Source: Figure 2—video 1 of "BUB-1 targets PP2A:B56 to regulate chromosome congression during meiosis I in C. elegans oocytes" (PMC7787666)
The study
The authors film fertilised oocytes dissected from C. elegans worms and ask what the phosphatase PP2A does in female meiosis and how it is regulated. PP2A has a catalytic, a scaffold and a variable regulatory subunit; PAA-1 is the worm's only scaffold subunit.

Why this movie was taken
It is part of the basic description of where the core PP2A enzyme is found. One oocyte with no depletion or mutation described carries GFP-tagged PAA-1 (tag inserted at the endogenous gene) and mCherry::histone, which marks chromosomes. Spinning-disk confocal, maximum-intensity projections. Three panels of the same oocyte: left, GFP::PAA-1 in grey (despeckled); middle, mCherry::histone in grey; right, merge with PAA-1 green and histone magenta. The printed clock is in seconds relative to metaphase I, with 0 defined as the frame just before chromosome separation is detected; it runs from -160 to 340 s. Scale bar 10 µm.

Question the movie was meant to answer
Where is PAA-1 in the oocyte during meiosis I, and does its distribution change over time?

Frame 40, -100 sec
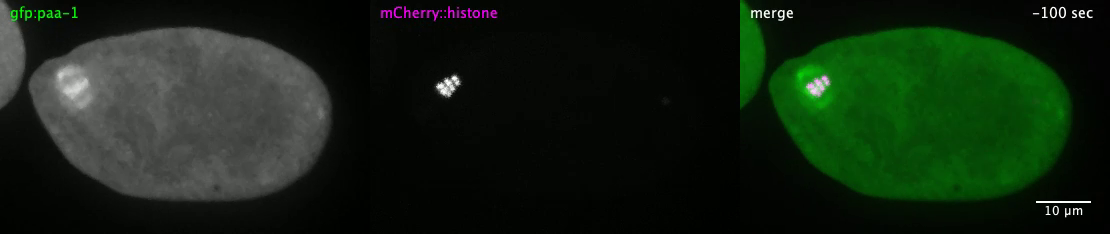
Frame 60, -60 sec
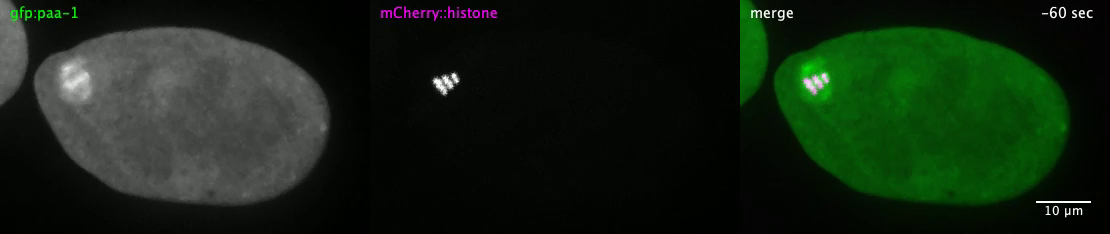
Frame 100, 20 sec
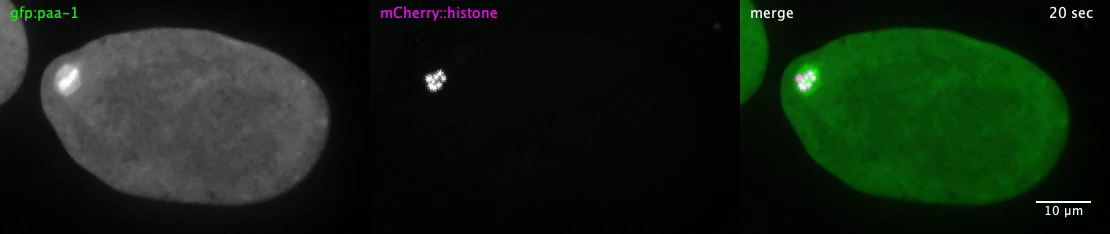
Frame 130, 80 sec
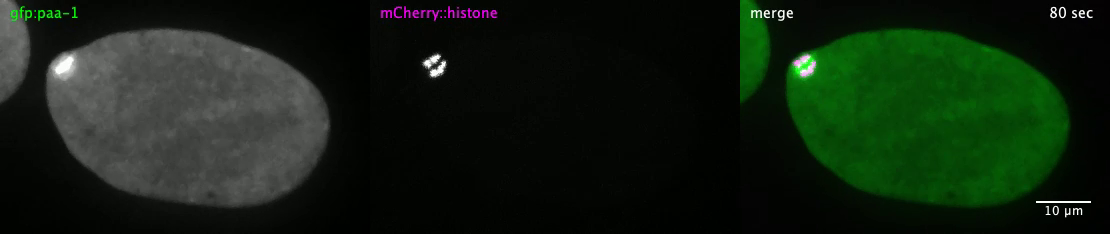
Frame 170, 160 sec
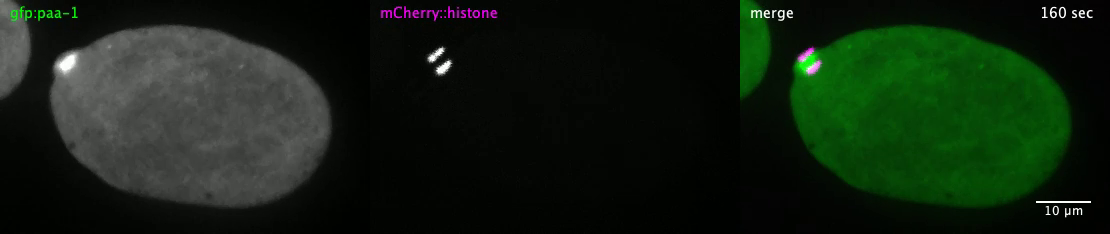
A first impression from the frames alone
PAA-1 on the central domain sharpens before homologues separate and then fills the gap, suggesting net recruitment as well as pole collapse. Seen: the central PAA-1 bar sharpens and brightens between -60 and 0 s, before separation is obvious. It then becomes a saturated block between the histone-marked sets by 80 s and stays so to about 160-180 s. The notes measured polar zones holding roughly 2.1-2.4 times the cytoplasm while they moved inward, so the gain is not an obvious swap with the poles. Established: midbivalent proteins such as BUB-1 lie between homologues in early anaphase, and PAA-1 cannot say which regulatory subunit is bound. Inference: core PP2A may be loaded onto midbivalent material at the metaphase-anaphase transition, with cytoplasm as a possible source. Compaction, the spindle moving nearer the surface, and display saturation could exaggerate this.

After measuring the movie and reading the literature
Phosphatase concentrates mid-spindle; overall spindle gain is unsupported
In five of five normal worm eggs the phosphatase scaffold PAA-1 became denser midway between the parting chromosome sets, while the amount seen on the whole shrinking spindle fell in four of the five, so loading from the surrounding cytoplasm is neither shown nor needed.

The tests that would decide this, summed z-stacks and photoconversion, cannot be run on maximum projections. What follows describes projected signal only.

PAA-1 is the scaffold of worm PP2A. In this oocyte it lies at both spindle poles and as a bar between paired homologues. The first reader saw the bar sharpen before separation, then fill the gap, and proposed net recruitment.

The observation stands. The bar rises from 2.46 times cytoplasm at -60 s to 2.80 at 0 s while homologue spacing stays flat. Pixels saturate from -20 s, 132 of them by 80 s, so the solid block is partly a display effect; the less clipped Figure 2A still shows a brighter bar at 80 than at 0 s. Central concentration appears in 5 of 5 wild-type oocytes, and before separation in 4 of 5.

The interpretation holds only in part. In 4 of 5 wild types the poles lose more than the centre gains, and total signal is lower by 100 s. In the main movie, between -60 and 40 s, the centre rises from 331 to at least 425 while the polar zones fall from 611 to 406. Correcting for clipping does not reverse the fall: 1083 to 644 by 100 s. So a swap with the poles is not excluded, as the reader thought; polar concentration holds up because the zones shrink. Nor is a swap shown.

Results against this reading: Figure 4-video 3 gains overall, 489 to 683 before clipping; Figure 2-video 4 first rises, 810 to 1025; and the S283A mutant brightens proportionally as much as wild type. The paper's Figure 3D also shows PPTR-2 rising until about 0 s.

Spindle shortening contributes. One tubulin spindle shrinks from 1322 to 862 pixels and brightens from 4.96 to 6.41 times cytoplasm while its total slightly falls. Whether geometry explains everything is open: bar amplitude rises more than length shrinks in two oocytes fitted, but in the main movie fitted bar content only returns to its early value. Central signal fades in one bub-1(RNAi) oocyte and stays weak in one L282A,V285A oocyte.

The paper already states that PAA-1 concentrates in the central spindle and plots central-spindle PPTR-2 rising to about 40 s, while whole-spindle B56 falls from about anaphase onset. Earlier work saw SUMO increase in the same stretched rings.

I conclude that this is the reported concentration of PP2A in a shrinking spindle. Local loading remains possible; whole-spindle recruitment is not supported.

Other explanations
1. Net recruitment from cytoplasm to the whole spindle around anaphase onset (about 15%). For: fig4-video3 (1 of 5 wild types), the early rise in fig2-video4, Fig 3D PPTR-2. The main-movie rise, 755 to 942, precedes the claimed window. Against: 4 of 5 sums are lower by 100 s; Fig 2 supp 3C totals for both B56 subunits are flat then fall from about 0 s.
2. Geometry alone: compaction, rotation, movement to the surface (about 20%). For: tubulin control. For: fitted bar amplitude x length x width in the main movie is 123 at -160, 135 at -140, 91 at -60 and 133 at 20 s, so it only returns to its early value. Against: amplitude over haze rises (main 0.54 to 0.90, -60 to 20 s; fig3 WT 0.63 to 1.03, -40 to 40 s) more than bar length shrinks (12.5 to 10.9; 9.2 to 9.1); but only 2 oocytes were fitted, main amplitude was already 0.69 at -120 s, and the fit switches solution from 60 s.
3. Local loading on the midbivalent, source unspecified, balanced by loss elsewhere: a sub-case of the best explanation, not a separate share. For: central gain in little-clipped oocytes; Fig 4H central-spindle PPTR-2 rises from about 0.7 to 1.0 between -40 and 40 s (by eye). Untested for PAA-1.
4. Display clipping: rejected as the cause. It makes the 80-160 s block look uniform, but fig3 WT, almost unclipped, and the less-clipped Fig 2A show the same concentration.

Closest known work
Nearest: PMC7787666 (source; opened): same PAA-1 concentration, and BUB-1/B56 dependence of the chromosomal pool; quantifies B56 subunits over time, not PAA-1.
PMC6679583 (opened in passages): midbivalent rings stretch into rods in early anaphase; GFP::SUMO increases after anaphase onset and drops sharply at about 100 s; BUB-1 stays in the ring core and is lost in late anaphase. Same place, similar timing; different protein.
Left as new: only my rough PAA-1 budget (centre up, poles down more, 4 of 5 wild types), from projections.
PMC6138424 (abstract only): ring complexes leave chromosomes at anaphase onset and disassemble. PMC10156168, PMC10005782 (search results only): BUB-1 with PLK-1 or HCP-1/CLS-2.

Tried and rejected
Merge panel as a less clipped copy: no extra range. Clip-aware two-component fit: totals usable, bar/haze split not used after 40 s. Automatic axis unstable in fig2-video4 WT and at late times; only the broad trend is used. Clocks in a check for fig3- and fig4-video3 were off by 20 s, with padded duplicate frames; a check uses corrected clocks. Edge text may contaminate the fig2-video4 double-depletion row, so it is not used. Single pptr-1(RNAi) and pptr-2 deletion oocytes also brighten modestly (top signal 2.12 to 2.44 and 2.15 to 2.32, -60 to 100 s). My earlier statement that BUB-1 mutants lack an equal rise is withdrawn: S283A rises proportionally as much as wild type. Bleaching rejected.

